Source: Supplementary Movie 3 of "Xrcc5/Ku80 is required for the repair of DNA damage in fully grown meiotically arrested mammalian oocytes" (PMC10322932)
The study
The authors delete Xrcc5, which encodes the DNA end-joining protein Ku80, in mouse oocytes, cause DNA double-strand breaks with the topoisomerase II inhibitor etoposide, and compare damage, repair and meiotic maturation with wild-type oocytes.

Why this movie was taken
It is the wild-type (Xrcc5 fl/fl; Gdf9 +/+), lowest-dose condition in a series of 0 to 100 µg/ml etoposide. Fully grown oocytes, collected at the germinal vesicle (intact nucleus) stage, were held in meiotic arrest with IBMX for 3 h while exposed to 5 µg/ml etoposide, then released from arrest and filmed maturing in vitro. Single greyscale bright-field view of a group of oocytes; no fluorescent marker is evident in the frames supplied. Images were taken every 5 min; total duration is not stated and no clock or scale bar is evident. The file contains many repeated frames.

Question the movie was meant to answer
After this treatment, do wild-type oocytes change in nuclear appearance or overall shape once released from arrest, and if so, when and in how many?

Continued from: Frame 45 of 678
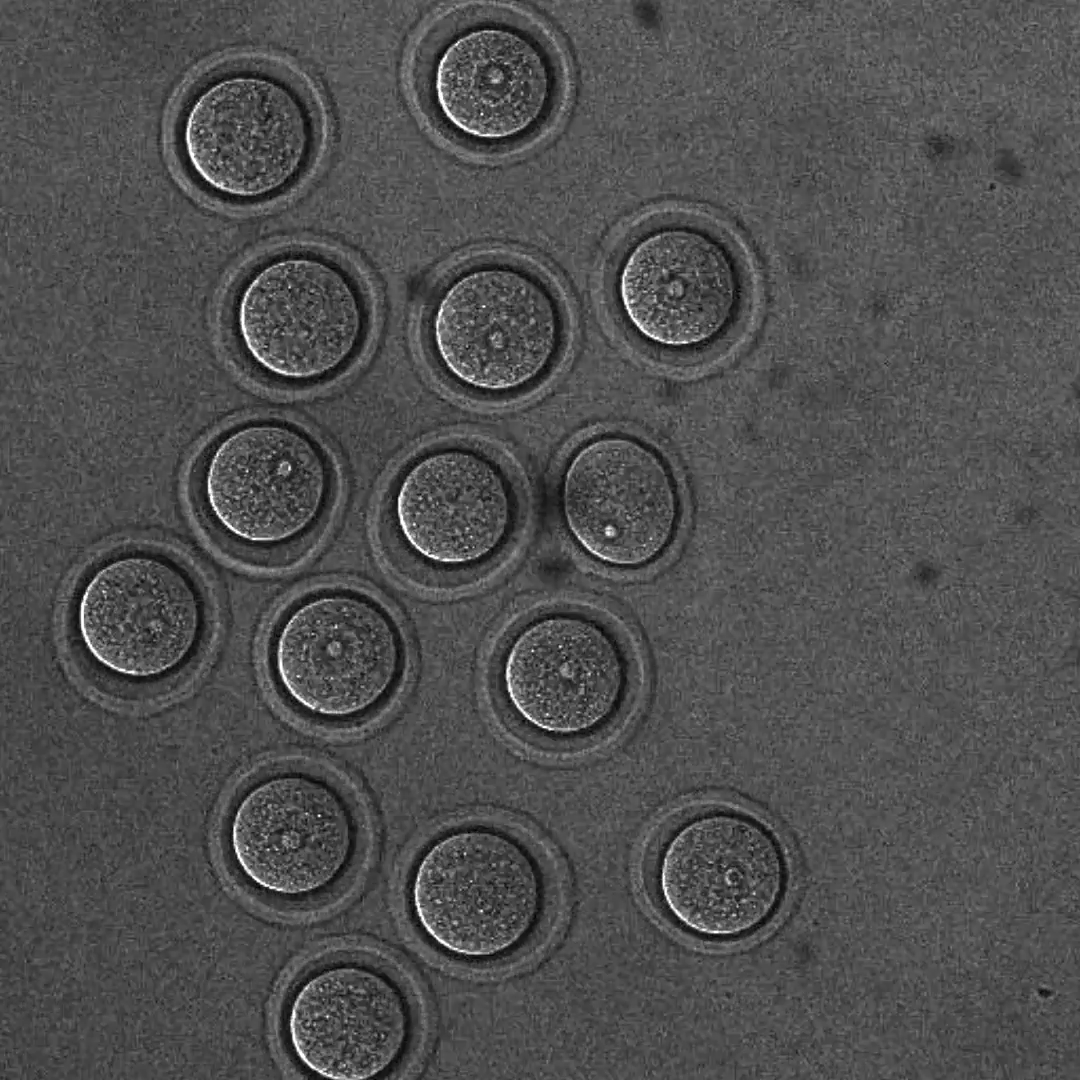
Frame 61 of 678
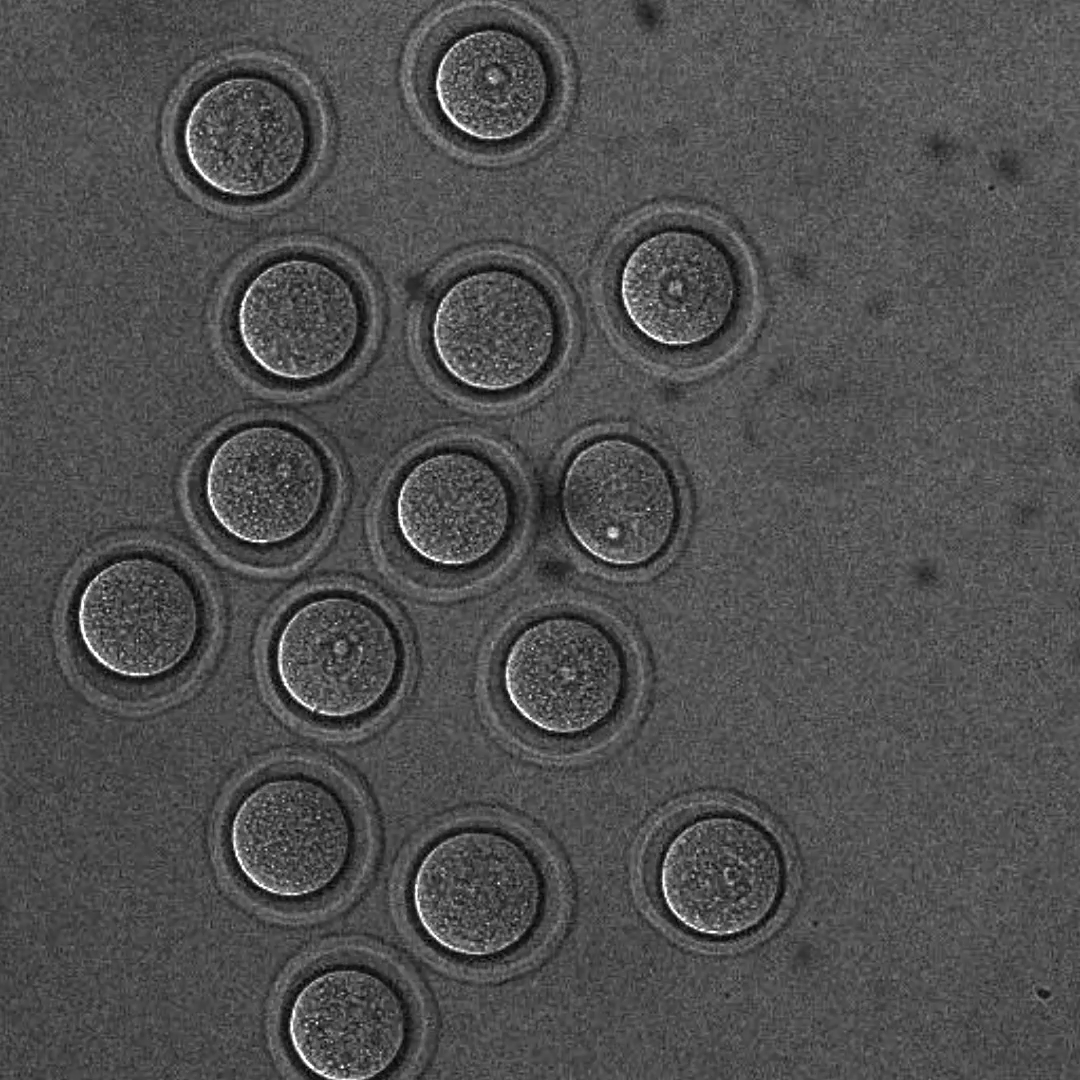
Entry into M phase is spreading through the group: about eight of the fifteen oocytes have now probably undergone GV breakdown. The five scored earlier have not regained a nucleolus, which strengthens the case that those losses were real. Three more have followed: the leftmost oocyte, whose nucleolus was already fading, then the cell above the lowest oocyte and the one just left of the right-hand upper cell. In this last cell a clear nucleolus vanished within five movie frames, again suggesting a switch-like CDK1 rise in each cell.

Seven still show a nucleolus. In the cell just above and to the right of the leftmost oocyte it has dimmed steadily, so breakdown is probably near; the oocyte below the oval one looks fainter too, but less consistently. The topmost and oval oocytes remain sharp.

Thus at least half have probably entered M phase despite etoposide, consistent with the weak G2/M checkpoint. The laggards may simply vary naturally. No polar body or shape change is visible.

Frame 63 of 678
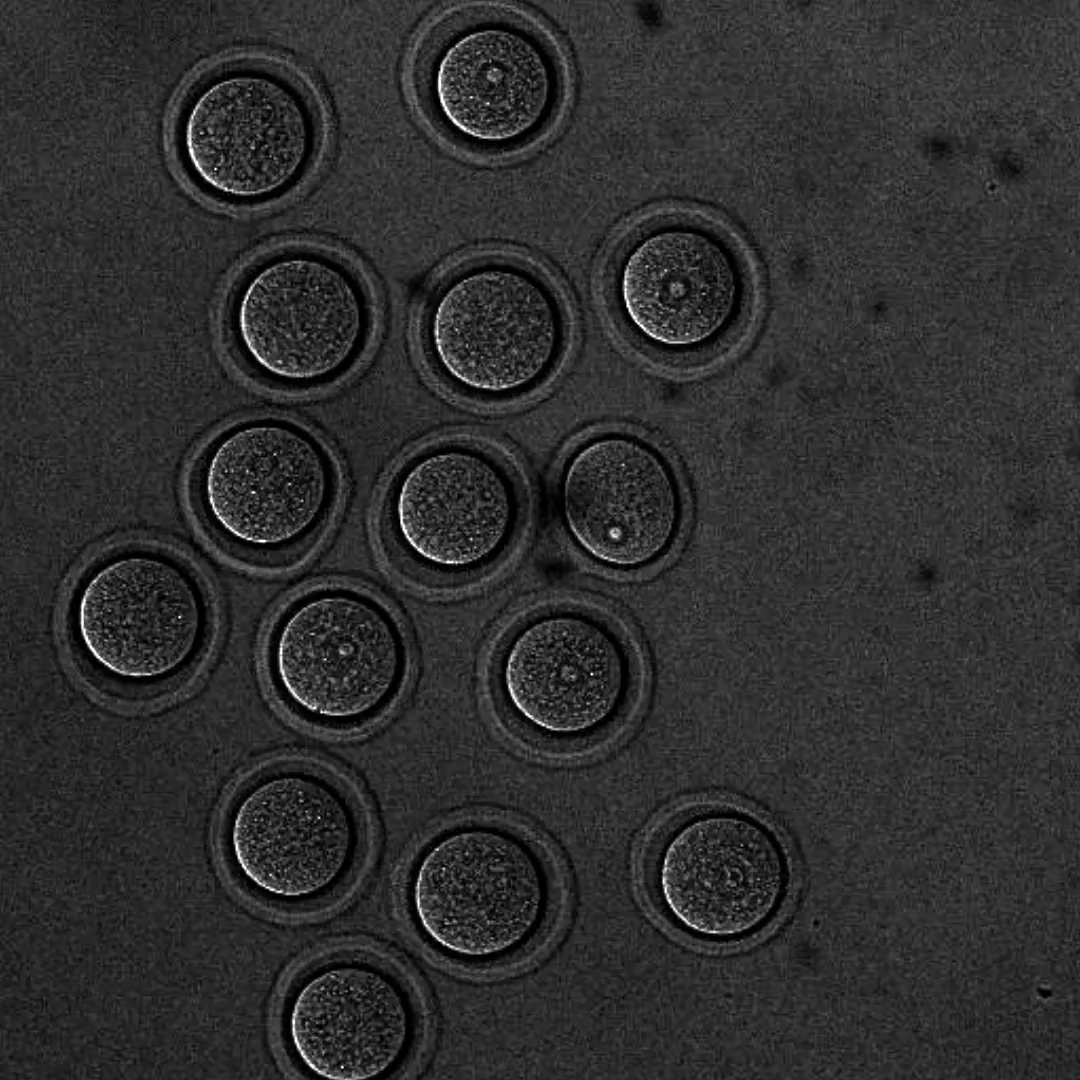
A ninth oocyte has probably begun GV breakdown. In the cell just above and to the right of the leftmost oocyte, the nucleolus had already dimmed steadily and can no longer be told apart from the cytoplasmic granules. The whole image is darker here, but six other nucleoli remain visible, so lighting alone is unlikely to explain the loss; it still needs to persist. In this cell the slow fading before the final loss may reflect nucleolar disassembly as CDK1 activity rises, though movement in depth could look similar.

The eight scored earlier have not regained a nucleolus. The oocyte below the oval one now shows a clearer body, so its earlier faintness was not breakdown. In the oocyte to the right of the leftmost, the nucleolus looks slightly smaller and has shifted a little, too small a change to call.

No polar body or shape change is visible, which is expected so soon after GV breakdown.

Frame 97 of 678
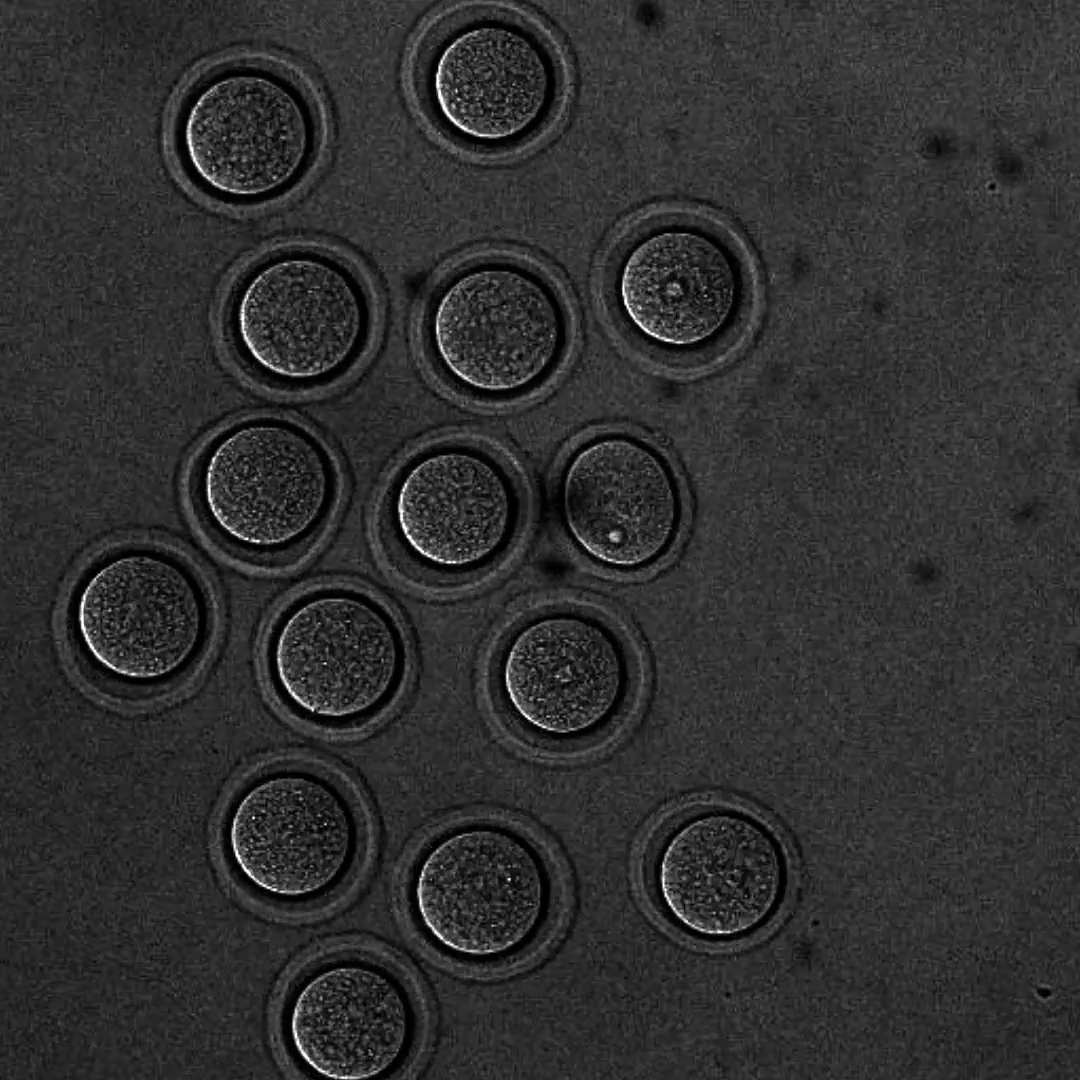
Eleven of the fifteen oocytes have now probably passed GV breakdown. The topmost oocyte and the one to the right of the leftmost both kept a clear nucleolus for most of this interval, then faded and lost it within roughly the last ten movie frames. In each, a long stable phase ended in rapid loss, again fitting a CDK1 threshold. None of the nine scored earlier has regained a nucleolus, including the ninth, which supports that provisional call.

Of the other four, the right-hand upper and oval oocytes still hold distinct nucleoli. In the cell below the oval one, the nucleolus was round until recently and now looks irregular, so disassembly may be starting; the outlying lower cell shows only a faint body and is uncertain.

Etoposide at this dose has therefore not stopped most cells entering M phase. The laggards could be slowed by damage or intrinsically slower; the oval cell's off-centre nucleus may mark poorer competence, as in other mouse oocytes. No polar body or shape change is visible.

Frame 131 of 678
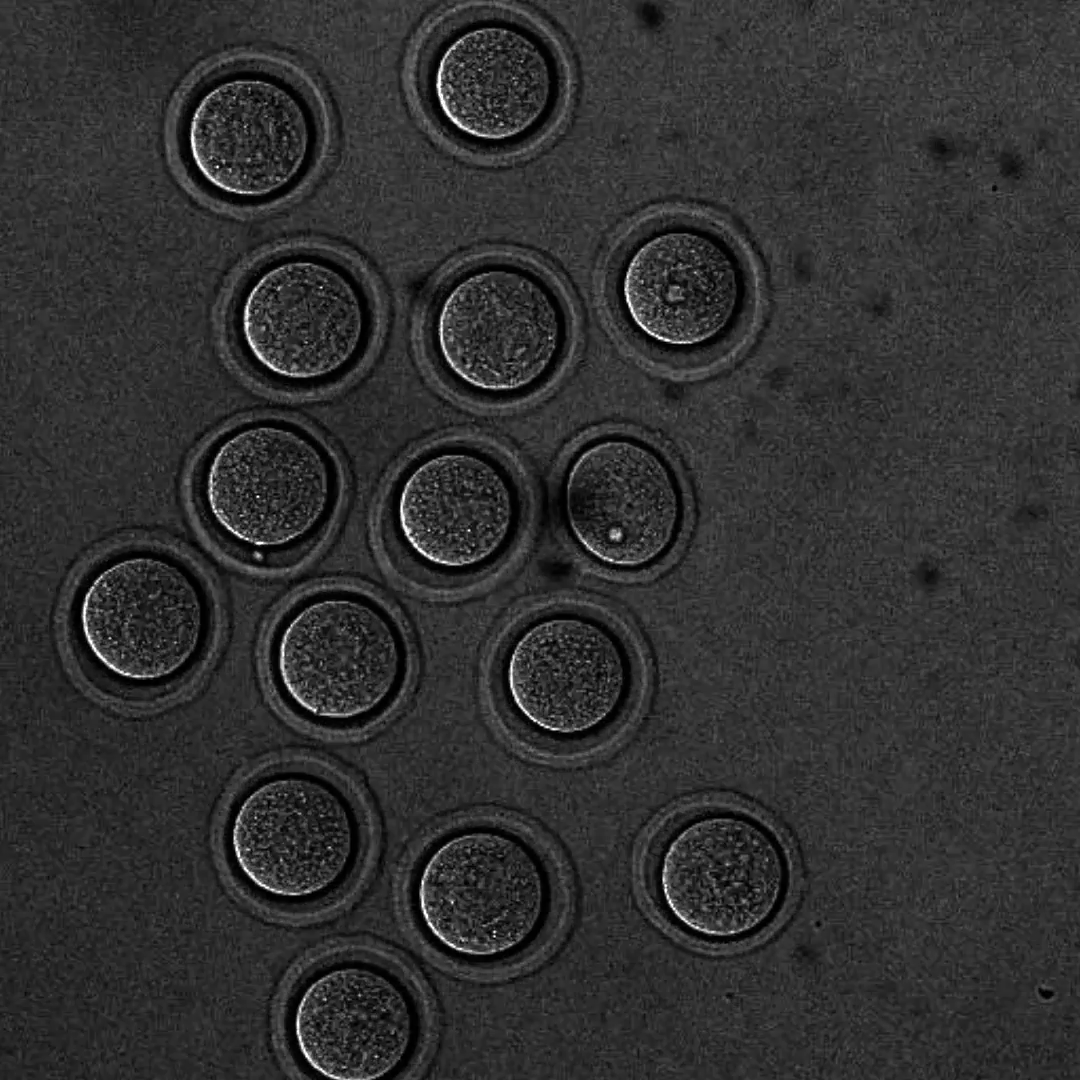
Twelve of the fifteen oocytes have now probably passed GV breakdown. The cell below the oval one lost its irregular nucleolus early in this interval and has not regained it, supporting the earlier reading that disassembly had begun. The outlying lower cell is a possible thirteenth: its faint body has merged with coarse, shifting granules, so I would leave it unscored. No earlier loss has reversed. The right-hand upper and oval oocytes keep distinct nucleoli, so in these two CDK1 activation probably remains insufficient; the movie cannot say whether damage or poorer competence holds them back.

The oocyte just above and to the right of the leftmost has a new speck in its perivitelline space. It first appeared at the cortex, then separated from it. It is far smaller than a normal polar body, so it is more likely a cytoplasmic fragment or debris than a meiotic division.

The cells past GV breakdown are probably assembling spindles, but I cannot identify any here. No polar body or overall shape change is visible.

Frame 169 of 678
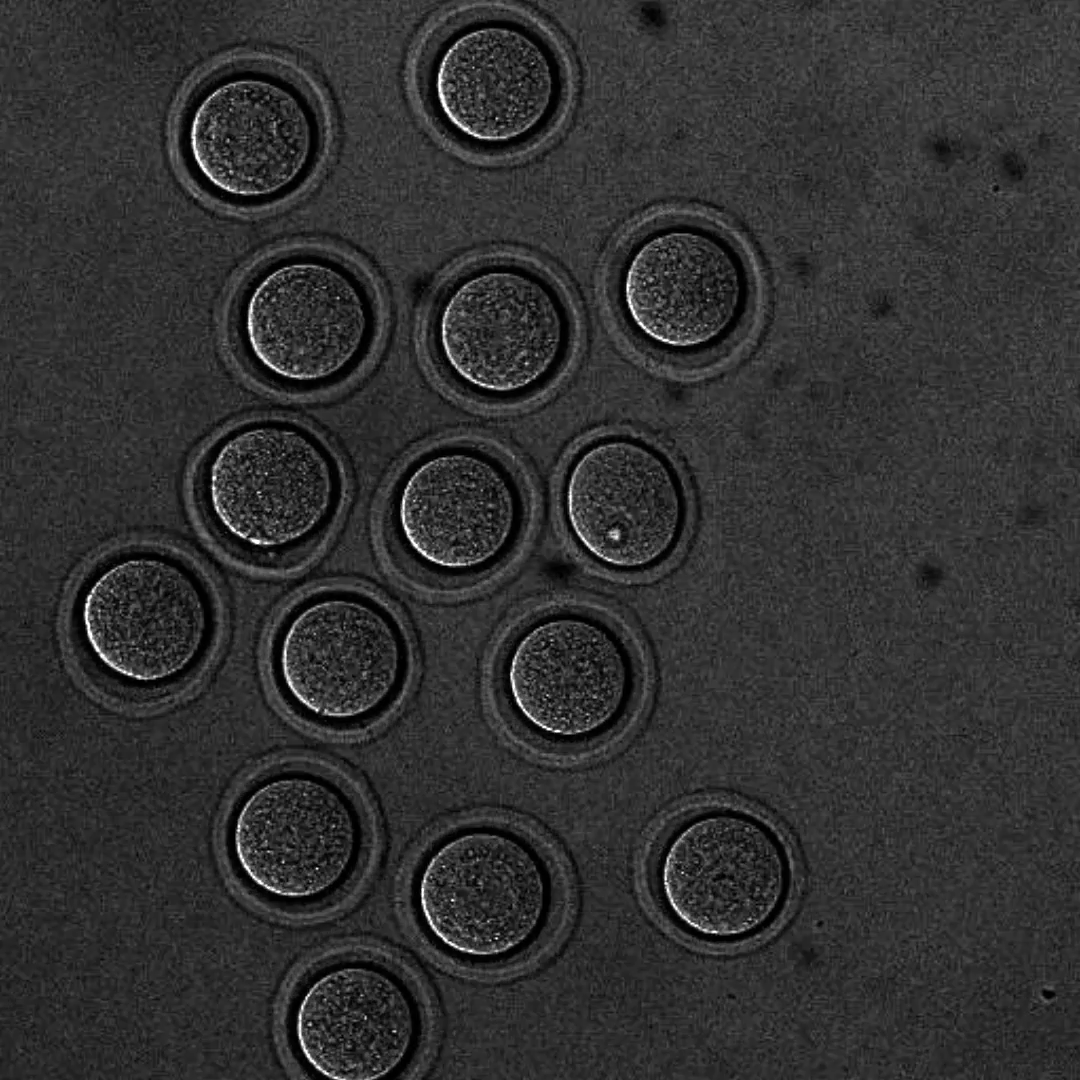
Another late oocyte, the right-hand upper one, has now probably passed GV breakdown, bringing the count to thirteen. Its nucleolus was still visible at the start of the interval, though already somewhat angular. It stayed that way for about 15 min, then disappeared between two successive images, 5 min apart, nearly 3 h after filming began, and has not returned. CDK1–cyclin B probably crossed its threshold late in this cell, so the cell was slow rather than permanently blocked. The outlying lower cell has regained no clear body, making it a probable fourteenth.

Only the oval oocyte clearly keeps a compact, off-centre nucleolus. As its neighbours received the same etoposide and matured, poorer intrinsic competence is a plausible reason, but a stronger damage response in this one cell cannot be excluded.

The perivitelline speck beside the oocyte above and to the right of the leftmost spread into a faint blur and was indistinct late in the interval, while a bright patch began to form at the cortex next to it. A polar body would stay compact and far larger, so repeated local blebbing is likelier. No polar body or overall shape change is visible; any spindle assembly is hidden here.

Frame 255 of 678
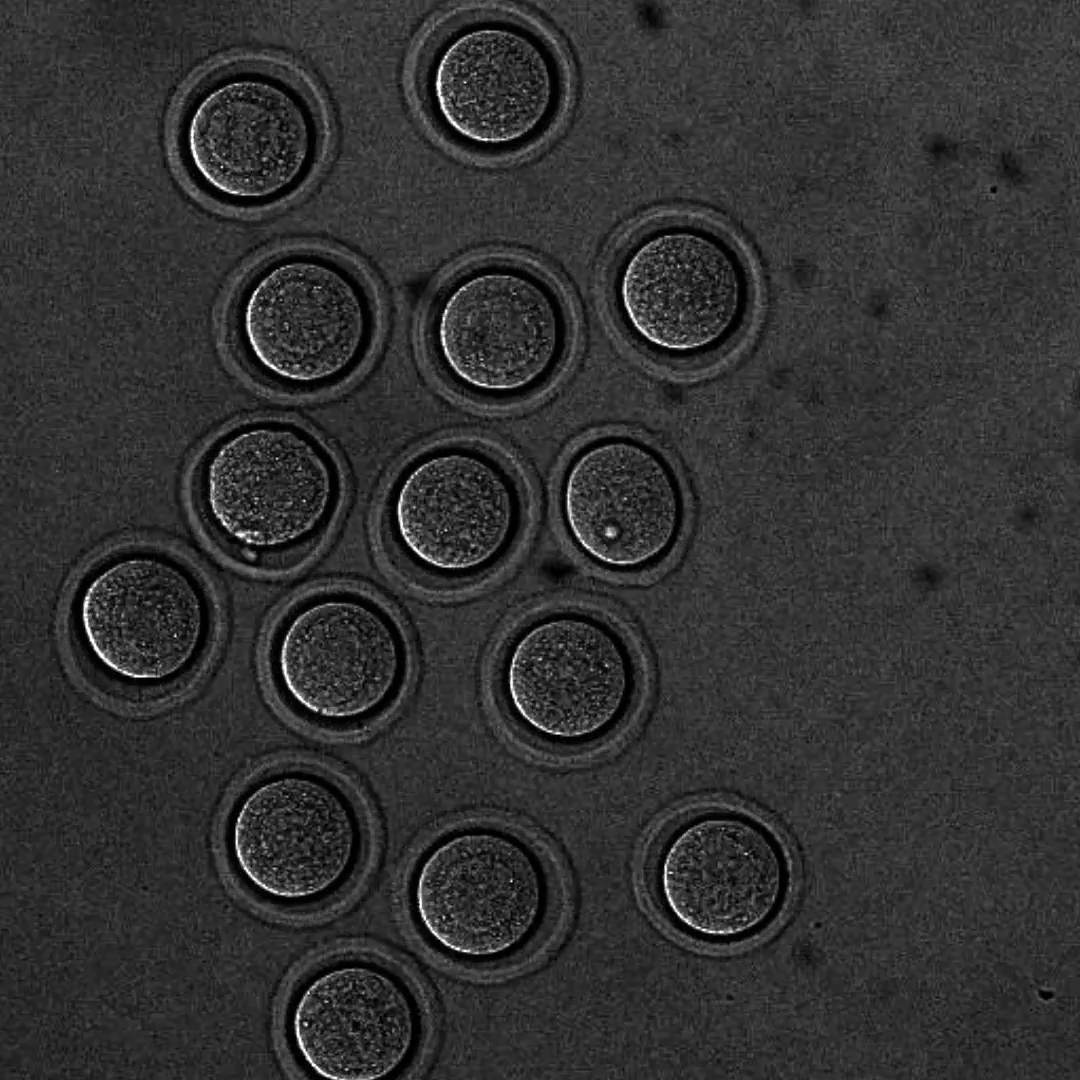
The oocytes that have passed GV breakdown are probably in meiosis I, building spindles and reorganising organelles around them. In several, such as the uppermost left oocyte and the one below it, the granules now lie around a smoother central zone that persists through the later part of the interval. In other mouse oocytes, ER-like vesicles and then mitochondria form layers around the meiosis I spindle (PMC6959240). That would fit here, although focus also affects granule texture and no spindle is directly visible.

The oocyte above and to the right of the leftmost first enlarges a bright patch at its cortex, then shows small bodies in the perivitelline space beside it. These bodies are still too small and irregular for a normal polar body, so local blebbing or fragmentation is likelier.

The oval oocyte alone still clearly keeps its nucleolus, so it remains at GV stage. No definite polar body or marked whole-cell shape change is visible.

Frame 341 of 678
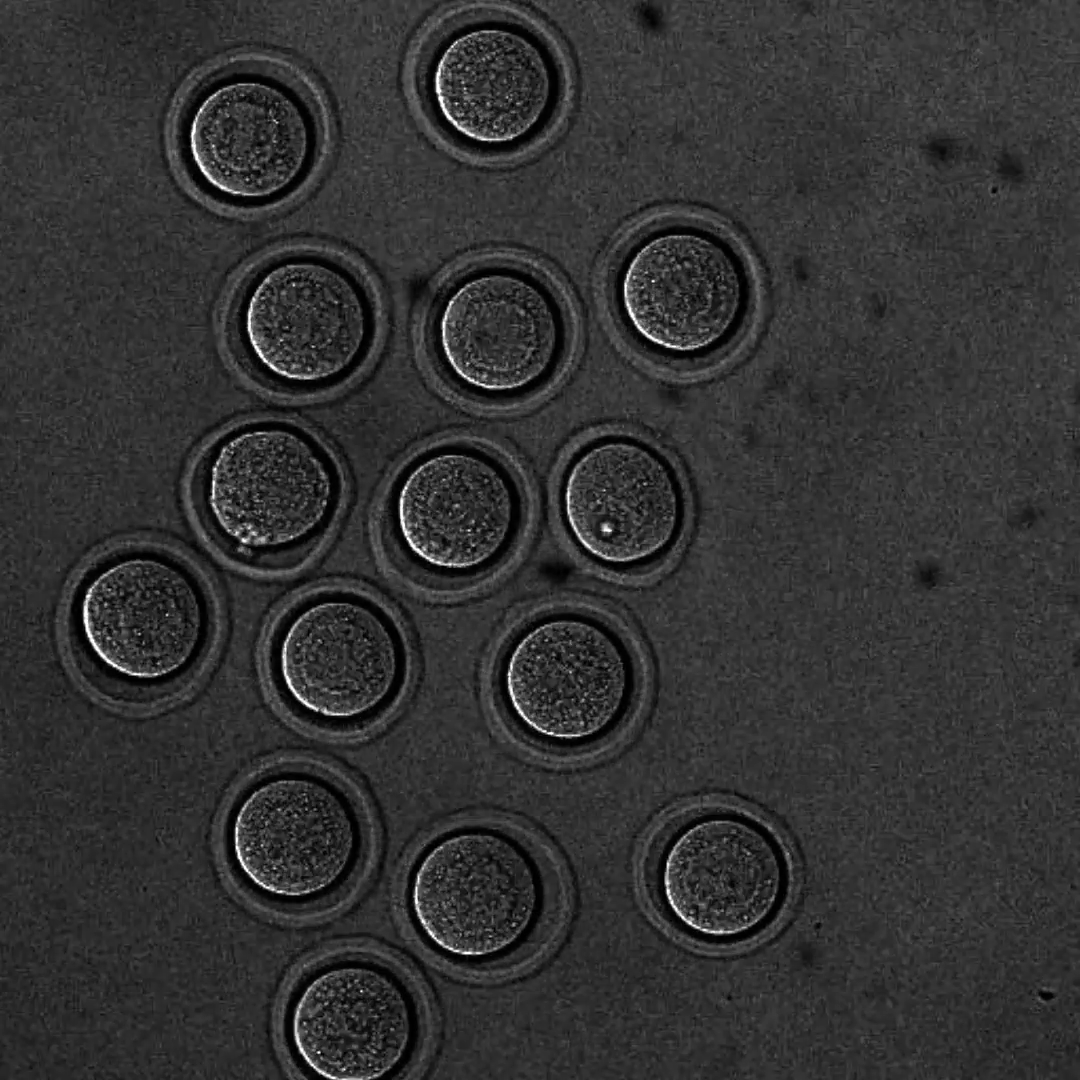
Most oocytes are probably still in meiosis I before anaphase, because none has pushed out a normal polar body and nearly all keep their rounded form. The uppermost left oocyte and the one left of the right-hand upper cell still show granules encircling a smoother centre. That fits organelles gathered around a spindle, though the spindle itself remains unseen.

In other mouse oocytes, the spindle assembly checkpoint restrains APC/C until chromosomes are properly attached, and DNA damage can activate it too (PMC4659839). Its state here cannot be seen. About 6.7 h have passed since filming began, and the paper's untreated wild-type oocytes also lack polar bodies and show similar rings at this time. Their absence here therefore does not yet show arrest.

The fragments beside the oocyte above and to the right of the leftmost multiply into a cluster along its cortex, but none approaches polar body size, again favouring local blebbing. The oval oocyte's nucleolus brightens and dims but persists, so this cell alone remains clearly at GV stage. It is also slowly rounding up, its long side drawing back slightly from the zona.

